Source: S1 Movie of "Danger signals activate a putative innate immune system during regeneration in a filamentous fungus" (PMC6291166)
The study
The authors cut hyphae of the filamentous fungus Trichoderma atroviride with a scalpel and study how the fungus responds to injury and regrows, using live calcium imaging, drugs, mutants and gene expression.

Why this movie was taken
It is the injured case in the basic description of calcium at wounds; a companion movie shows undamaged hyphae. The strain is wild type carrying plasmid pEM12, which expresses the calcium sensor GCaMP6 (green, brighter when cytosolic free calcium rises). No drug is mentioned. Hyphae were cut about 80 µm behind the tips of leading hyphae. Single panel, confocal laser scanning microscope, 60x oil objective; frames are projections of stacks captured during a 5 min period. No clock or scale bar is seen in the first and last frames, and the exact frame interval and moment of the cut are not given. The authors note that the scalpel can block light when it is introduced. Identification rests on file order and caption; nothing printed in those frames confirms it.

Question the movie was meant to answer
Does the calcium signal in hyphae change around a scalpel injury, and if so how, when and where?

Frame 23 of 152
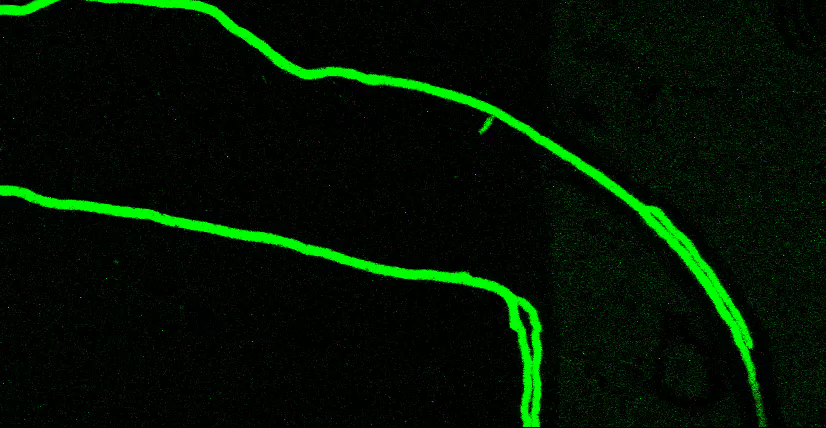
These *Trichoderma* hyphae are injured in this first stretch, and cytosolic calcium rises almost at once along everything in view. GCaMP6 reports free calcium, which pumps normally keep low. For the first 21 frames two dim hyphae extend forked tips. Individual tips, and the short side branch, brighten about three- to four-fold for a few frames and recover, as expected of growing tips. The upper hypha's colony-side end also brightens about five-fold before anything moves, so something may already be disturbing it off-field.

In frame 22 a dark band crosses the scan, almost certainly the scalpel blocking light. Beyond it, in the same frame, the hyphae are displaced and near saturation, so the rise takes less than one frame. By frame 23 both hyphae are at least 7 to 19 times brighter than before, over their whole visible length, while blank medium in that scan changes little; higher gain does not explain it. Torn or stretched membrane letting calcium in, stretch-gated channels and store release all fit.

The blade folds the upper branch back along its parent and bends both lower limbs sharply aside. Their lengths still match, with the other tips just out of view, so I see no severed end. Septal pores plugged by Woronin bodies limit leakage in related fungi (PMC5656841).

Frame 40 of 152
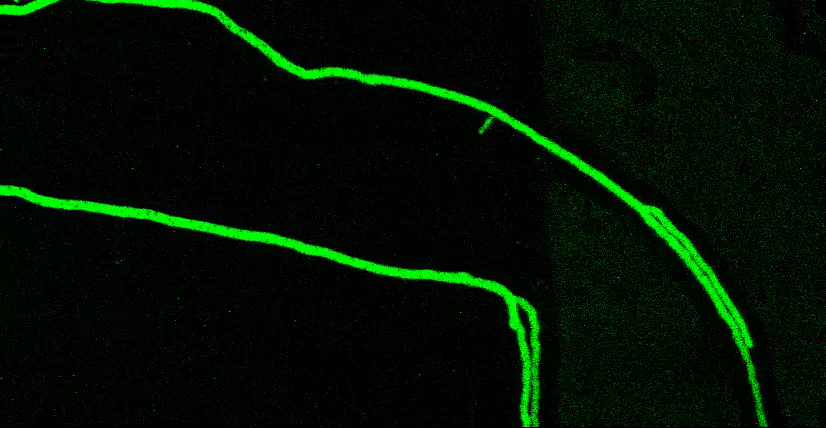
Both hyphae hold the calcium rise that came with the blade. GCaMP6 stays at or near display saturation along most of their length, so the peak and the first part of any recovery are hidden. The upper hypha's outermost visible stretch is the exception: it was still fairly dim just after the blade passed, brightens over about five frames, and then is the first part to fade. Calcium may have reached that thin end last, or the end settled back into focus after being dragged. Elsewhere the signal falls only slightly. Small dark specks begin to show in the older cytoplasm, probably vacuoles or other organelles that exclude the sensor.

A rise that lasts many frames along whole hyphae is unlike the brief tip pulses before injury. It suggests continued entry or release, or pumps overwhelmed by the load. The folded-back branch, whose tip was extending before the cut, no longer lengthens. Tip growth needs a tightly localized calcium supply and turgor, so flooding the cytoplasm or losing pressure could stop it. No cytoplasm visibly streams out and the hyphal outlines hold, so any open wound lies outside this view or is already sealed.

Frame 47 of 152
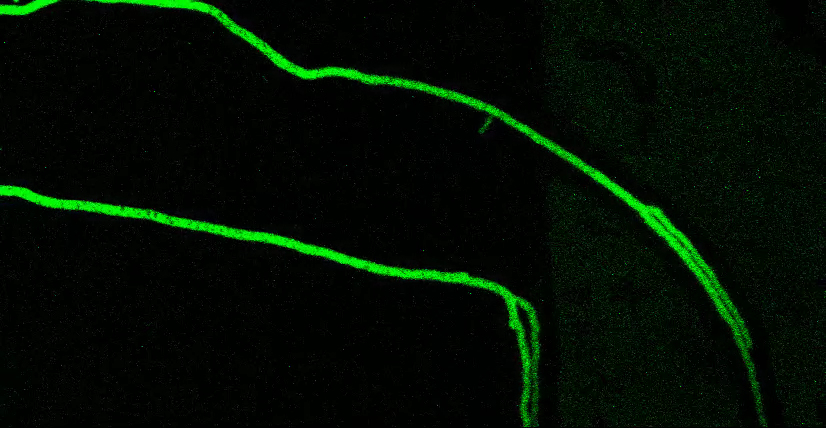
The hyphae begin to recover from the wound-associated calcium rise, and recovery starts distally. GCaMP6 falls fastest in the outer stretches, in the limbs bent by the blade and in the short side branch. It stays close to saturation in the older parts toward the colony. Pumps moving calcium into stores or out of the cell would do this, and thin, young cytoplasm with more membrane per volume may clear sooner. Because the older cytoplasm still exceeds the display range, part of the apparent order could be a display effect.

The upper hypha now shows a sharp edge between its side branch and its fork. Signal drops behind that edge while the stretch ahead of it stays bright. A smooth gradient would be expected if calcium moved freely, so a septum with a narrowed or plugged pore probably sits there, letting neighbouring compartments recover separately. No septum is visible, and injury-induced plugging is a guess.

The blade has gone and the hyphae keep their positions, so new shading or movement does not explain this uneven fall. The outlines hold, with no leakage and no extension of the folded branch tip.

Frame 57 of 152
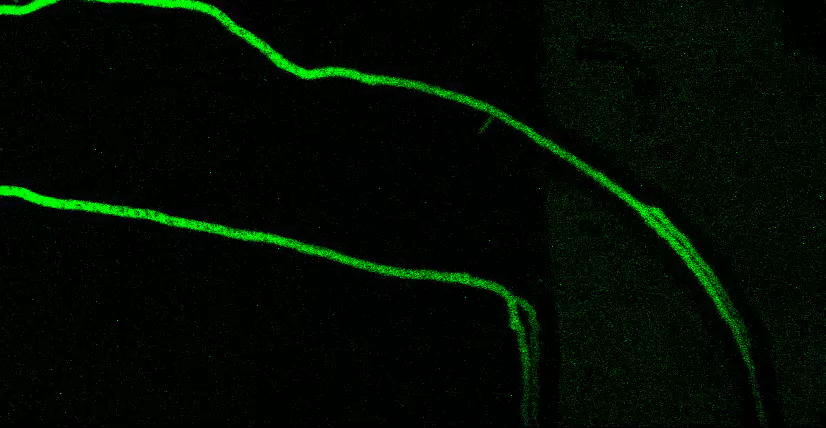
The hyphae keep clearing calcium, and recovery now includes their middle stretches. The short side branch almost fades out. In the upper hypha the compartment around the fork stays brighter than the stretch just behind it, with the division at the same sharp edge, for several frames before it too declines. Recovery is therefore not a simple sweep back from the tips; neighbouring stretches clear on their own schedules, as septum-bounded compartments would. The ends toward the colony remain brightest, the upper one still saturated.

The haze in the medium, which appeared with the cut, falls by only about a tenth to a fifth while parts of the hyphae lose far more, so changing illumination or focus explains little of this. Bleaching probably adds to the decline. But these hyphae began dim and jumped at injury, so a return downward is most simply calcium being pumped back into stores or out of the cell. The signal is still several times its level before the cut in most stretches, so recovery is incomplete. No new local calcium pulse, leakage or tip extension appears.

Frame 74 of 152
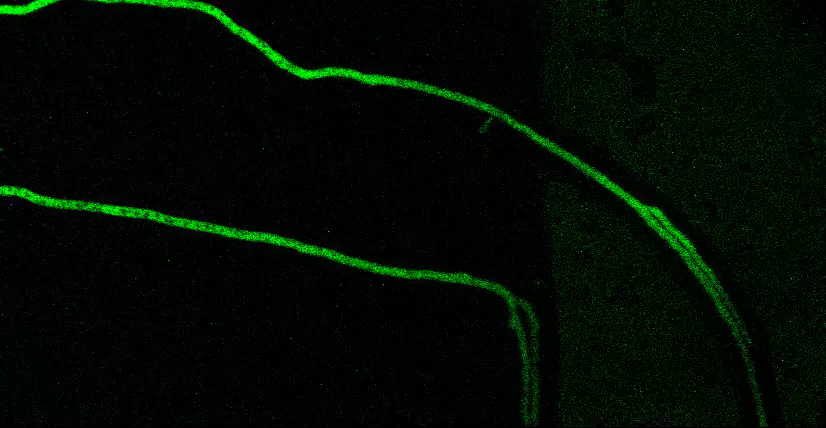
The overall calcium decline slows, and small local pulses now appear on top of it. Around frame 65 the upper hypha brightens by roughly 40 percent in the stretch behind the sharp edge, then fades within about four frames. At frame 70 the lower hypha lights up briefly behind its branch point and is back down by about 74. These are weak, but neighbouring stretches and the haze do not match them, so short channel openings or store release followed by pumping are likely. They arise well behind the tips, where none of the brief pulses before the cut were seen.

The older part of the lower hypha continues to fall, with dark specks, probably sensor-excluding organelles, now showing almost to its colony-side end. The upper hypha's older end is only starting to leave display saturation.

Calcium has not settled at rest: most stretches remain about four to nine times brighter than before injury, on an uncalibrated display. Some of that could come from the changed position and focus after the cut. Slow leak, continuing entry or weakened pumping would also hold calcium up. Neither the side branch nor the folded tip lengthens, so growth remains arrested.

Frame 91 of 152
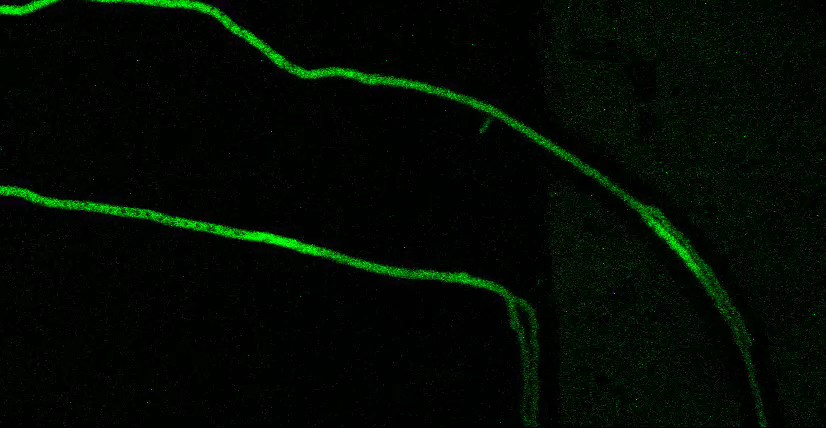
The lower hypha fires its first strong calcium transient since the wound rise began to clear. GCaMP6 jumps within about three frames in the stretch behind the branch point and just into the base of one limb, then fades over roughly a dozen. From about frame 82 a second stretch farther back toward the colony fires to near saturation, with sharp limits on both sides and a dimmer gap between the two. That suggests separate release or entry sites, perhaps in different compartments and perhaps coupled by a messenger through septal pores, rather than one flood of calcium. Fast channel opening and slower pumping would fit the shape. At the end the upper hypha's own trunk brightens beside its folded branch, for only a frame or two.

The lower hypha returns almost to display saturation, so plenty of working sensor remains; the fall since injury was not mainly bleaching.

Before the cut, brief pulses were at tips and in the young side branch. These are larger and lie behind the tips, so they are probably aftershocks of injury. Localized calcium transients also occur in other fungi under calcium stress (PMC7617832), and one cut cannot exclude chance. Outlines stay intact, with no leakage or growth.

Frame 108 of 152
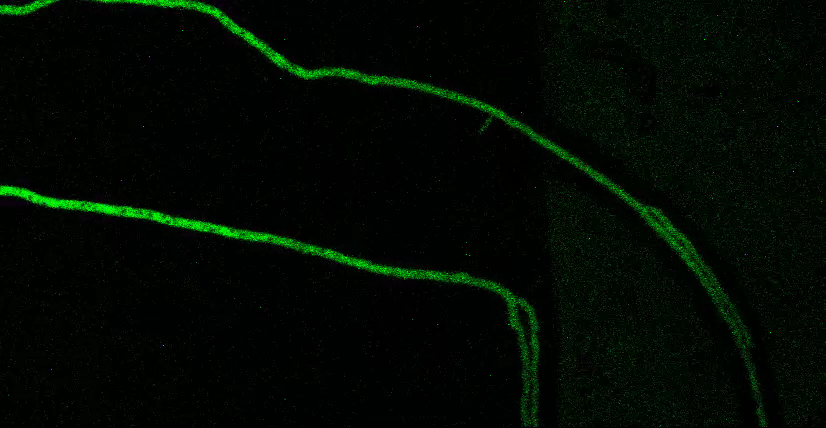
The calcium pulses come and go at separate sites, each clearing quickly. The upper trunk's peak is mostly gone within three frames while the folded branch beside it barely changes, so that rise stayed within one hypha. The lower hypha's raised stretch subsides over about ten frames. At frame 96 the zone some way behind its branch point fires again, weakly, and is near baseline about two frames later.

Both hyphae then reach their dimmest point so far, around frame 102, and start to climb together. The haze in the medium dips and recovers too, so part of this is shared illumination or focus. The lower hypha's older end gains clearly, partly filling in its dark-speckled cytoplasm, and the bent limbs roughly double from a low level. Those gains exceed the haze's, so a slow, widespread calcium rise probably contributes.

I see no front crossing between the sites, so independent local pulses fit as well as coupling. Repeated firing means the channels or stores recover within tens of frames, and rapid clearance shows that pumps and buffering still work in these injured cells. That argues against an open tear in these stretches, though a plugged septum could be shielding them from one elsewhere. No leakage or growth appears.

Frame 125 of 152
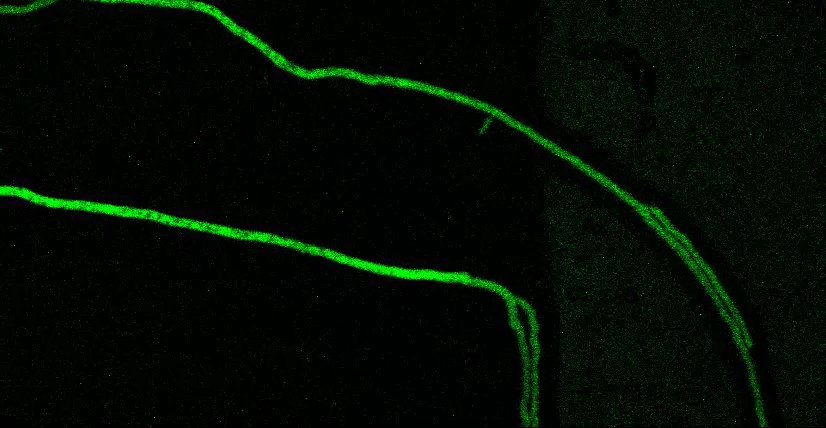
The lower hypha fires its distal calcium zone again, and this time the pulse has a sharp distal limit. GCaMP6 there creeps up for some frames, then about three frames before the end jumps to near saturation behind the branch point. The rise stops abruptly at a slight step in the hyphal outline, and the short piece beyond it and both limbs hardly respond. Free diffusion would blur such an edge, so a septum probably lies there with its pore narrow or plugged, or the release machinery ends at that compartment. The first strong pulse crossed this point without stopping, so any barrier can change.

Before the jump, both hyphae brighten slowly and widely. From frame 102 to 120 the distal limbs more than double and much of the upper hypha gains by half or more, against about a quarter to a third for the haze. Shared illumination or focus accounts for some of that, but a gradual second calcium rise through both hyphae probably lies beneath it.

The upper hypha's oldest visible end goes the other way and dims, with one drop of about a fifth near frame 122. Neighbouring parts of one hypha can thus change calcium in opposite directions. No leakage or tip extension appears.

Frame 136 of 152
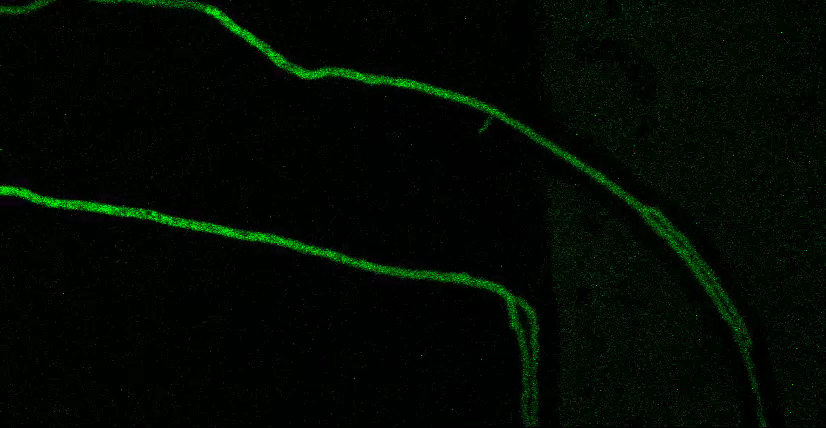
The lower hypha clears its latest calcium pulse where it arose. GCaMP6 behind the branch point has already fallen well below its peak within about two frames, is close to baseline by about four, and then stays low. Neither the short piece beyond the sharp edge nor the two limbs brighten as the pulse fades, so little calcium seems to pass forward. That fits pumps and buffers removing it within the compartment, with a restricted septal pore or a local limit to release, though no septum is visible. The older part of the lower hypha falls more slowly and less completely, and its colony-side end stays brightest.

The upper hypha also splits into compartments. Its oldest visible part, until now the brightest, loses more than half its signal over about ten frames, while the adjoining stretch loses only about a sixth. The division between them stays at one fixed, sharp point. A change of focus or lamp would not stop at such a line, so this older compartment is probably clearing calcium on its own, or losing sensor-filled cytoplasm through damage farther back; these frames do not separate the two. Outlines hold, with no visible leakage and no growth.

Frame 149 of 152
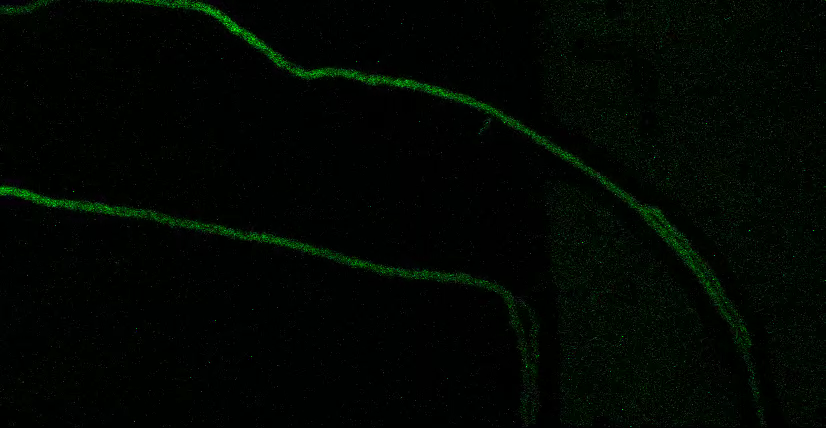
The lower hypha finishes clearing most of the calcium still raised in its older part, and no compartment fires again. Its GCaMP6 signal slips at frame 136, holds until about 138, drops clearly by 140, then drifts down slowly. That lag behind the distal zone, which cleared within a few frames of its peak, fits compartments that pump or store calcium on their own schedules. The extreme colony-side end again stays brightest.

Not all of this fall need be calcium. The upper hypha, both pairs of limbs, the side branch and the haze in the medium also dim, so weaker excitation or collection, or a focus change, probably contributes, with some bleaching. The older lower hypha loses more than the upper trunk ahead of its sharp edge, which suggests that real calcium clearance adds to the shared loss. The fading limbs and side branch keep their outlines, so I read this as lower signal, not emptied cytoplasm.

Signal remains about two to three times its level before the cut in most stretches, so calcium may not be fully back at rest, though position and focus changed with the blade. The folded branch tip still shows no extension, so growth has not visibly resumed.

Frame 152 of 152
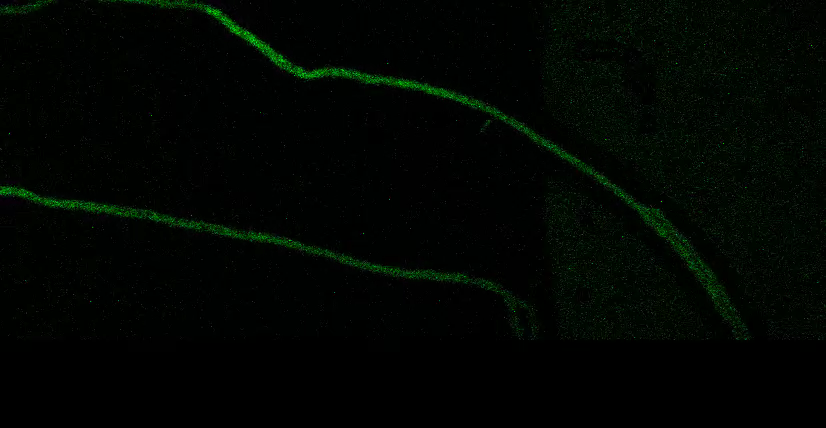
Both hyphae end the recording with their visible lengths intact and largely quiet, with no new calcium pulse. The upper trunk's GCaMP6 signal strengthens slightly around its bend, while the lower hypha's colony-side end loses some of its brightness. Both changes are too small and brief to call a calcium event. The distal limbs vanish in the last frame only because the scan stopped partway; the medium's haze ends along the same straight line, so this is not emptied cytoplasm.

Across the movie, the blade's passage in frame 22 was followed within that frame by calcium rising along both hyphae. The cells then cleared it over tens of frames, fired repeated local pulses behind the tips, and came down to a level still somewhat above where they began. Entry through strained or torn membrane, channel opening or store release could start the rise, and pumping would end it; without a drug or mutant here, the source is unknown. Rapid local recovery speaks against an open tear in the visible compartments, but a plugged septum could protect them from a wound elsewhere. The severed point itself is not visible.

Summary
Fungal hyphae keep cytosolic calcium low by pumping it out of the cell or into stores, so membrane damage, channel opening or store release should brighten GCaMP6. For 21 frames two *Trichoderma* hyphae are dim and extend their tips, with brief calcium pulses at individual tips. The upper hypha's colony-side end also brightens about five-fold. In frame 22 the scan goes dark, almost certainly under the scalpel, and the hyphae are dragged aside. Within that frame GCaMP6 nears saturation, and by frame 23 both hyphae are at least 7 to 19 times brighter along their visible length.

The signal stays high to about frame 40, then falls, distal parts first, slowing by about frame 74. Local pulses follow in the lower hypha behind its branch point (frames 70, 75–78, 96 and 123–126) and farther back (82–85), with brief ones in the upper hypha (65 and 91). A broad, slow rise between about 102 and 120 partly reflects shared illumination or focus. By the end signal is about two to three times its starting level. The folded branch tip stops extending after the blade. I saw no severed end or leakage.

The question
Yes. Calcium rises sharply with the scalpel's passage, in less than one frame, along both visible hyphae rather than at one spot. Unchanged blank medium argues against higher gain, though saturation hides the peak and focus changed as the hyphae moved. The rise lasts tens of frames and recovers unevenly, with later pulses well behind the tips. In the undamaged movie one hypha keeps growing, about 13 µm in 203 s, with fluctuations strongest near its tip and no sudden rise along its length. The wound response is therefore strongly supported, from one injured field and one control. The upper hypha's rise before frame 22 may mean earlier disturbance off-field. I cannot give distance from the severed point, which is not visible, or exact times, as this movie has no clock; the control's frames are 1.6 s apart. The source of calcium is not shown. Other work in this fungus reports that chelating calcium blocks regeneration after injury, and that extracellular ATP raises cytosolic calcium (PMC10714772).

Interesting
1. Calcium floods the whole visible length in under a frame. Aspergillus calcium waves average about 4 µm/s (PMC7617832), so a wave from one cut may be too slow; strain along the dragged hyphae could open channels everywhere. My confidence in the speed is high, in the cause low. Drag hyphae without cutting them, at faster frame rates and lower gain.

2. Sharp, fixed edges divide calcium signals: in the upper hypha between side branch and fork (about frames 46–55), in its older part (from about 127), and at a step in the lower hypha (123–126). Septa with narrowed or plugged pores are a moderate guess. The lower edge was crossed by an earlier pulse, so any barrier may close later. Stain septa during imaging and compare mutants lacking Woronin bodies.

3. After injury, pulses repeat behind the tips, where the frames before the cut and the undamaged hypha show little. They could be wound aftershocks that help restart growth or branching. My confidence is moderate that they follow injury, low for function. Count them in many cut, dragged and uncut hyphae, with external calcium chelated or store release blocked, and see whether new tips emerge there.

